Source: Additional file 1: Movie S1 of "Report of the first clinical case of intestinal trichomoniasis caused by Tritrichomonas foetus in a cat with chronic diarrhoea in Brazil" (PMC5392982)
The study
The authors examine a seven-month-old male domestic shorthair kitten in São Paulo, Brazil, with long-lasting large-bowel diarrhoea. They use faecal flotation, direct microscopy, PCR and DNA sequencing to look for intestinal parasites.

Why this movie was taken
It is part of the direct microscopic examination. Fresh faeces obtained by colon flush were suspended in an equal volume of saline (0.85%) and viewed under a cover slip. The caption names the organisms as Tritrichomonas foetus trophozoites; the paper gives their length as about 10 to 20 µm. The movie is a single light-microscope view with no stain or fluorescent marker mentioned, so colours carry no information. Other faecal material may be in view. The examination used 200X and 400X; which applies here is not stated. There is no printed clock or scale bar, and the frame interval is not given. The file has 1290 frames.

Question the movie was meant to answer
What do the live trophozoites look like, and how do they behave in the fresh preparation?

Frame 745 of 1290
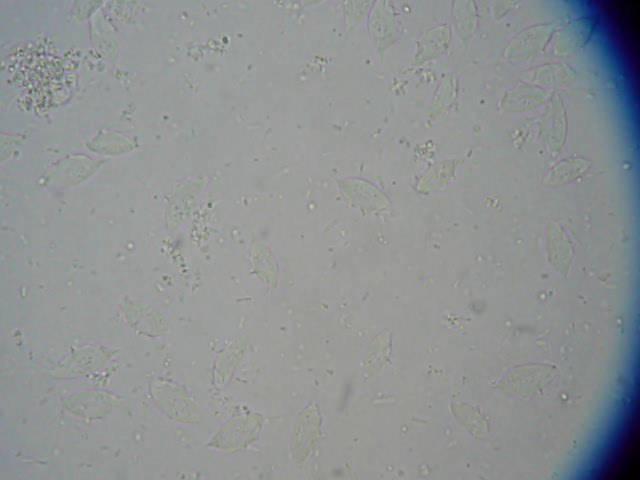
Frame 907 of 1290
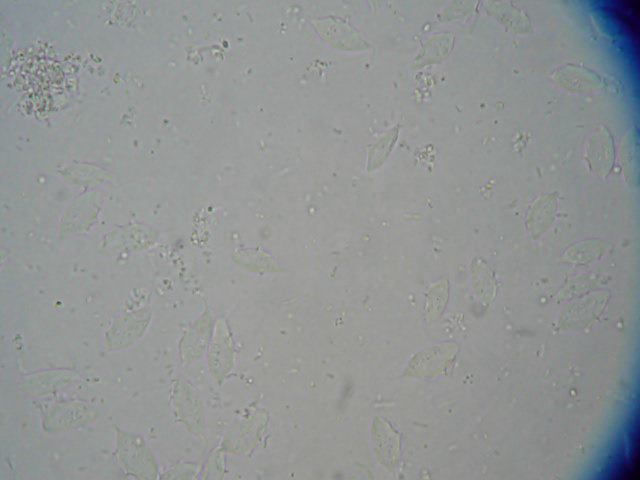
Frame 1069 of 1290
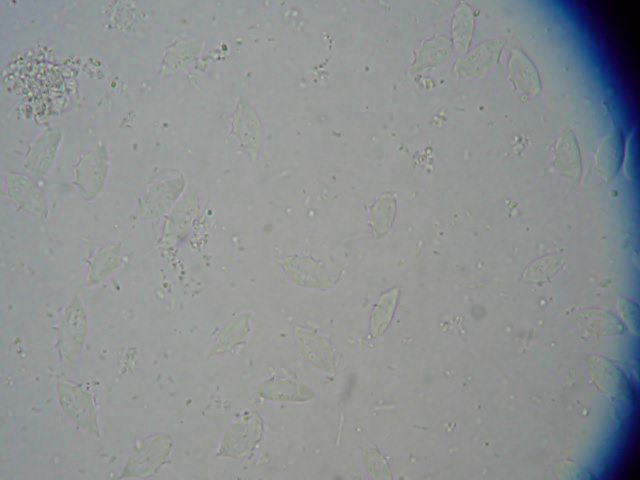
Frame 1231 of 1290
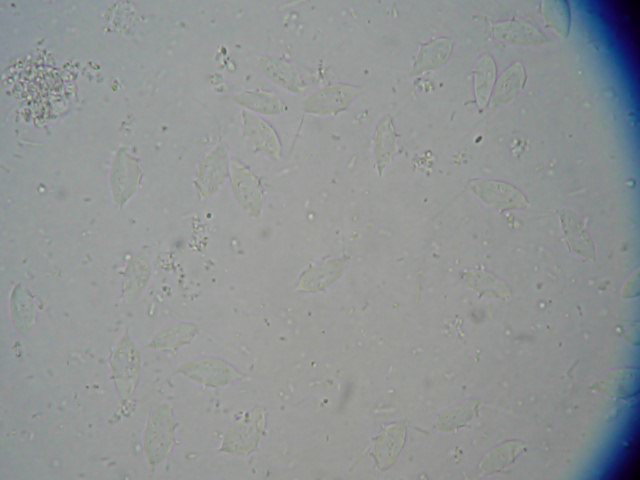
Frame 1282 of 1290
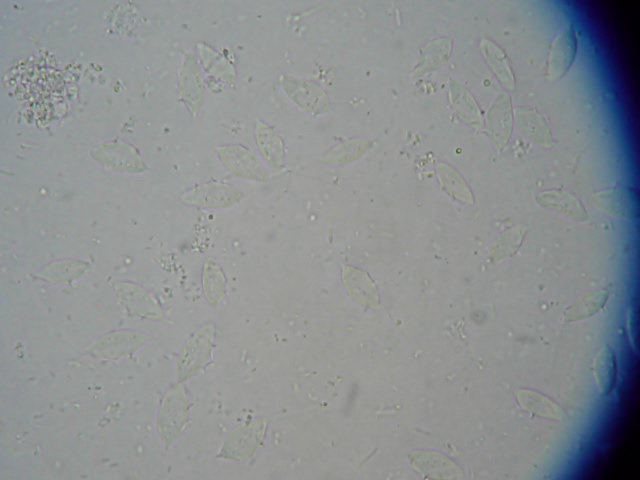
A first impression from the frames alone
A possible third travelling pair, with a thin straight filament between the two cells in some frames. Seen: one trophozoite lies near the small debris cluster at 883. A second is close above it by 907-920. At 957 they are in contact, and a thin straight line joins the lower cell's tip region to its partner. At 993 they lie against each other further toward the rim. At 1030 they are still together, with a short straight rod in the gap. At 1067-1069 two cells with a wider gap lie further rimward and could be the same two. Nearby debris moves far less. The notes describe two co-travelling pairs (358-718 and 1081-1231) but not this one. Inference: a flagellum caught on the partner, an axostyle tip or a strand of mucus could tether swimmers that met by chance. A rod-shaped bacterium lying between them is a serious alternative, since similar free rods are visible at 957. Identity is judged from sparse frames.

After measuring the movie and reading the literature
Two parasites swim together briefly, not tethered
Two swimming cat-gut parasites stayed side by side for about 40 video frames and then parted; the "thread" seen between them was probably one cell's own beating edge or flagellum early on, and later a loose rod that stayed behind when both cells had gone.

Does a thread tie two swimming Tritrichomonas foetus trophozoites together? This report covers one pair, followed through every distinct frame from 883 to 1096. The tether claim fails its tests.

The companionship is real but shorter than reported. A large lower cell is in place at 883. A smaller one swims down from above and comes within a body length at about 907. They stay within about 60 px until 1033, roughly 42 distinct frames, while moving toward the rim. A gap opens at 964-982 and closes again. After 1003 the upper cell lingers while the lower swims on; by 1057 they are 108 px apart. The neighbour at 1067-1069 is a third trophozoite, about 190 px away when the episode began. Such partner exchange was one of the first reader's refuting outcomes.

The "filament" is two things. At 955-961 the line lies on the leading margin of the lower cell, where a dark segment is already present at 949-952. It touches the neighbour in two distinct frames and is clear of it by 964. I infer the undulating membrane with its recurrent flagellum, or an anterior flagellum; Fig. 1b shows both structures. Brief catching is not excluded. At 1003-1030 the line is a straight rod about 20 px long, turned as the cells pass and left behind until about 1084. A similar rod lay free close by before the pair arrived; it drops out of view at about 979-1000, so that it is the same rod is inferred, as is its being a bacterium.

Did they stay together longer than chance? A first null gave 1.5-2% of encounters lasting 42 frames, but short tracks biased it low. With full-length windows the figure is 5-9%, including 6.1% from two cells outside the pair, and a simulated field of 30 independent swimmers produces about 37 such encounters per movie. The duration is ordinary. The nulls rest on four hand-read tracks. Two facts lean the other way and remain untested against chance: headings agreed well (cosine 0.76), and the cells were often only 29-42 px apart. Contact alignment or weak stickiness is therefore possible. A second pair stays flank to flank from about 907 to 1042 without a visible bridge. Common flow is unlikely, since two neighbouring cells head elsewhere.

The paper reports only jerky forward motion. The nearest known result is electron microscopy of flagellar connections between T. foetus cells (PMC8630684), which is not demonstrated here. What remains is one ordinary encounter.

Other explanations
1. Brief flagellar catching on the partner at 955-958, about 0.07. For: the line abuts U in 2 distinct frames, and T. foetus flagella can connect by electron microscopy (PMC8630684). Against: clear of U by 964, and the cells stay near each other without it. Not excluded.
2. A lasting tether (axostyle tip, membrane tube, mucus), about 0.02. Against: the gap at 964-982, both cells turning separately, parting by 1033 and no line stretched between them on parting. A thread too thin to resolve cannot be excluded by image alone.
3. A loose rod between the cells at 1003-1030: favoured for that interval (about 0.95). It turns as the cells pass and is left behind.
4. Fluid flow carrying both cells, about 0.03. Against: C and D go in other directions in the same frames (net 56,114 and -65,-66 px against 190,18 for L).
5. Weak stickiness or contact/hydrodynamic alignment with no filament, about 0.15, overlapping with the best explanation. For: heading cosine 0.76 and the second pair. Against: duration is within chance.
6. Daughter cells finishing division, about 0.01. Against: U arrives separately from above.

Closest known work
Nearest: PMC8630684 (passages opened), electron microscopy of T. vaginalis and T. foetus cells connected by extra-axonemal structures in their flagella. Same: species and flagellum-to-cell contact. Differs: fixed cultured cells, no live pair; here the contact is brief and binding is not shown.
PMC10270686 (passages opened): cytoneme-like connections in T. vaginalis linked to clump formation, with a live video of filaments. Differs: species, and membrane connections not seen here.
PMC10747464 (abstract opening only): T. vaginalis monolayers and clusters. Differs: adherent culture.
PMC5392982 (opened): same movie, individual motion only.
Left as new: only a description of one temporary side-by-side encounter in fresh faeces, with a duration that chance explains. Seven searches found no paper on live co-swimming T. foetus pairs, a limited search.

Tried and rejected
Automatic blob linking followed mainly slow objects (median 1.3 px per distinct frame, against 3.3-3.4 for hand-read L and U); its 36% figure was discarded. A template tracker lost both L and U against hand positions and was discarded. The first hand-track null (1.5-2%) would have made the pair look unusually long, but counted track ends as partings, so it was replaced by uncensored windows and a field simulation. The bar filter often locked onto the smudge or a cell edge and was used only where enlarged frames agree (1015, 1024-1084, and most of 937-976). Not done: a chance test of heading agreement or spacing; a count of real encounters in the movie; absolute timing (no clock); the two other pairs in the first reader's notes.

